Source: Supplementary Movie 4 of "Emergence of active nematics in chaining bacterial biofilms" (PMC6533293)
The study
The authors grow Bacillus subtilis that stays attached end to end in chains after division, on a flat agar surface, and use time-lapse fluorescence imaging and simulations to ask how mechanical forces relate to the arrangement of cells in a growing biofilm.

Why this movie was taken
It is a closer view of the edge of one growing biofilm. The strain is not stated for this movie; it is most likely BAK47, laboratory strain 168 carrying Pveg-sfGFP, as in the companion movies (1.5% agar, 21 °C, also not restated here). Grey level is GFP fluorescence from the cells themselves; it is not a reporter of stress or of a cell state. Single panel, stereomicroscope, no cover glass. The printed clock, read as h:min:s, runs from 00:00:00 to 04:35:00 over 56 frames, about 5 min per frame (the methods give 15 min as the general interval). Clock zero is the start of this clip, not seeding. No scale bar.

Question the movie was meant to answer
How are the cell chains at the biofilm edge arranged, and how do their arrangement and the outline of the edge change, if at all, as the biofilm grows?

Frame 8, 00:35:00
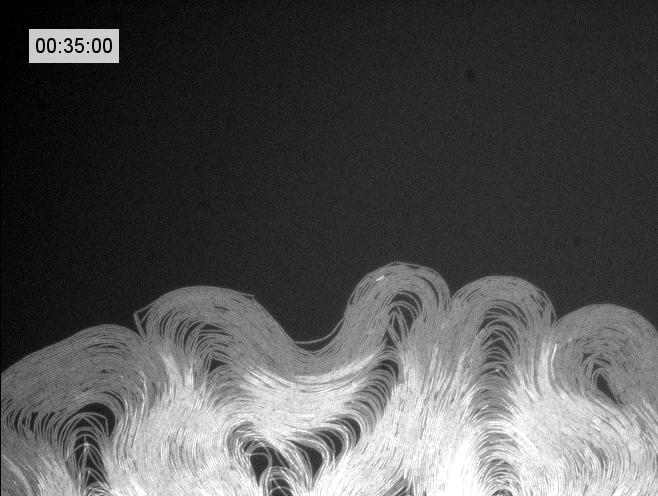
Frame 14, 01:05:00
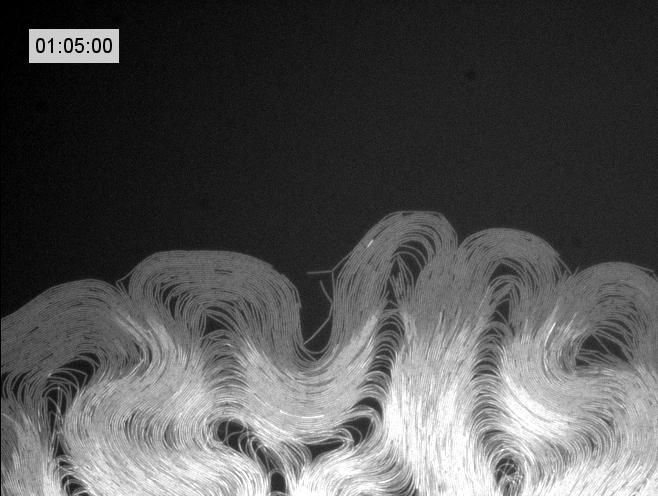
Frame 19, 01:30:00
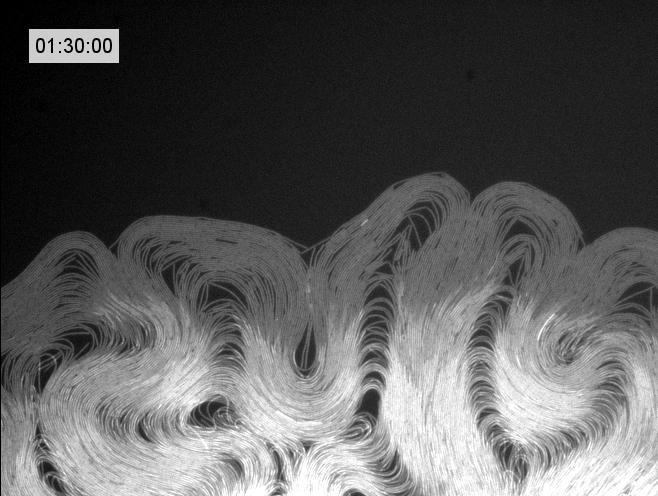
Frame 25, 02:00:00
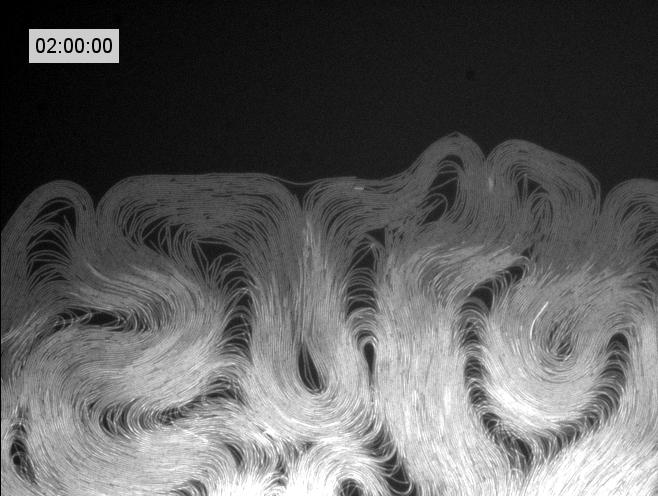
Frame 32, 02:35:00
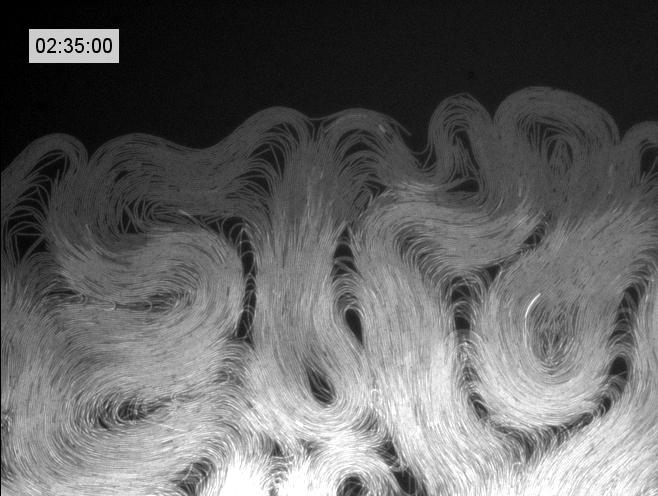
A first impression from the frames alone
Bright foci arise on the seam ahead of the bright-zone front, then become streaks. Seen: shortly after the walls touch, small bright spots lie on the seam, separated from the main bright zone by dimmer rim. Over the next 40 min bright streaks occupy the seam and approach the advancing zone. Inference: collision may push cells out of plane and start a second layer locally, rather than the layer arriving only by spreading from inside. This differs from guidance of an existing layer. Two overlapping chains or a few intrinsically brighter cells could look the same.

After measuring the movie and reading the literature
Bright spots arise where bacterial folds meet
At two of three closing folds examined in this movie, spots 1.6 to 1.8 times as bright as the surrounding bacterial sheet appeared on the contact line, apart from the existing bright zone, which suggests but does not prove that chains were stacking there; one of the two spots later disappeared.

What cannot be tested comes first: the movie has no depth information, so whether the bright spots are a second layer, and whether collision makes them, remains inference.

The biofilm edge is a sheet of chains, apparently one cell thick, that grows and folds. When a fold closes, its walls meet along a seam. The question is whether bright material on the seam arrives from the thick interior or starts there.

Spots detached from the interior bright zone appeared at two of the three seams I could follow. At the first, the walls touch at frame 17, nothing stands out in frames 17-18, and at frame 19 a spot reaches 1.7 times the sheet's brightness. Over frames 19-22 two spots grow into streaks, still detached, and they merge with the bright zone in frames 23-25. At the second, well ahead of the bright zone, a spot is clear in frames 24-26 at 1.6 times its surroundings and gone by frame 29. The third seam gave no clear early spot. In Movie 1 one patch appeared on a contact between two bundles. Movies 2 and 3 are too coarse.

Grey levels near the first seam fall into two peaks, the upper twice the lower, when the spots first appear, so local stacking is the simplest reading. The observation therefore stands, with onset moved to frame 19.

Several measurements go against squeezing as the cause. Sheet away from the seam was compressed at similar rates without early spots, and strain at the second seam, though largest as its spot grew, was not far lower before or while it stayed bright. Movie 1's patch reached only about 1.3 times the sheet, and a bend there brightened before the contact. Sharpness dipped and recovered around the time of the second seam's spot. At the first seam, loose chains trapped in the gap crossed where the first spot arose, so it may be passive overlap.

The paper reports stress from colliding chains and lift-off near -1/2 defects in simulation and late SEM. I did not open Movie 11, Fig. 2 or most supplementary figures as images. The nearest paper I opened shows second layers often starting where E. coli colonies collide, so this is a new case of a known kind. What is left as new is the setting, and a spot that vanished, seen once. Confocal stacks through many closing folds, with and without trapped chains, would decide it.

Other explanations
Probabilities are for separate questions and overlap.
1. Loose chains trapped in the gap form or seed the overlap at seam 1 (0.35). For: in frames 15-17 free segments bridge the gap and cross near (310-318, 285-300); the frame-19 focus is at about (308, 290). Against: no excess in frames 17-18; none visible at seam 2 in frames 20-22. This is a kind of stacking, but passive.
2. Intrinsically bright cells (0.05). Against: foci appear from nothing and the seam-2 spot vanishes. A bright dash carried in the right wall stays visible by eye; its automatic tracking failed.
3. Tips of chains continuous with the upper layer (0.2 at seam 1, 0.05 at seam 2). For: the right wall's bright tongue is about 20 px to the side. Against: dimmer pixels separate them for 3-4 frames. A connection below resolution is not excluded.
4. In-plane crowding without stacking (0.2). For: the seam-2 spot is reversible. Against: near-doubling in an already packed sheet.
5. Focus, exposure or codec (0.05). For: a sharpness measure falls from 964 (frame 18) to 526 (frame 24) and recovers to 718 (26), overlapping the seam-2 spot. Against: spots are local and the left-wall level is flat, 91-96 through frame 27.

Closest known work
Nearest: PMC4208374 (passages opened). In E. coli microcolonies under agarose the second layer often begins at the contact point of colliding colonies, in experiment and simulation. Same: contact sets where the second layer starts. Differs: separate cells, confined, distinct colonies. Left as new: the setting (folds of one chaining sheet, open surface) and, if real, a focus that vanishes (1 event).
PMC6533293 (source, opened): collision stress and lift-off at -1/2 defects in simulation and late SEM.
PMC11754464 (passages opened): M. xanthus layers triggered by motility-driven influx.
PMC4403855 (passages opened): single-layer B. subtilis chain bundles that fold at the colony edge.
PMC8599862 (abstract only): growth-driven reorientation in V. cholerae.

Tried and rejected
A whole-field map of isolated bright components could not serve as a seam-versus-control count: it fires on outer-rim chains in early frames and inside the jagged front. Automatic tracking of the carried bright dash lost it. The left fold in frames 1-12 was rejected as a repeat because its streak is already joined to the bright zone; a short bright dash there lies off the seam, so small bright marks are not confined to seams. Seam 3 counts against: no clear early focus, and later streaks near its cusp include bright chains carried in from the rim. Movie 1 repeats each image about four times, so only distinct images were used. The earlier statement that seam 1 persists because it is squeezed more strongly is withdrawn: its strain includes the closing gap.

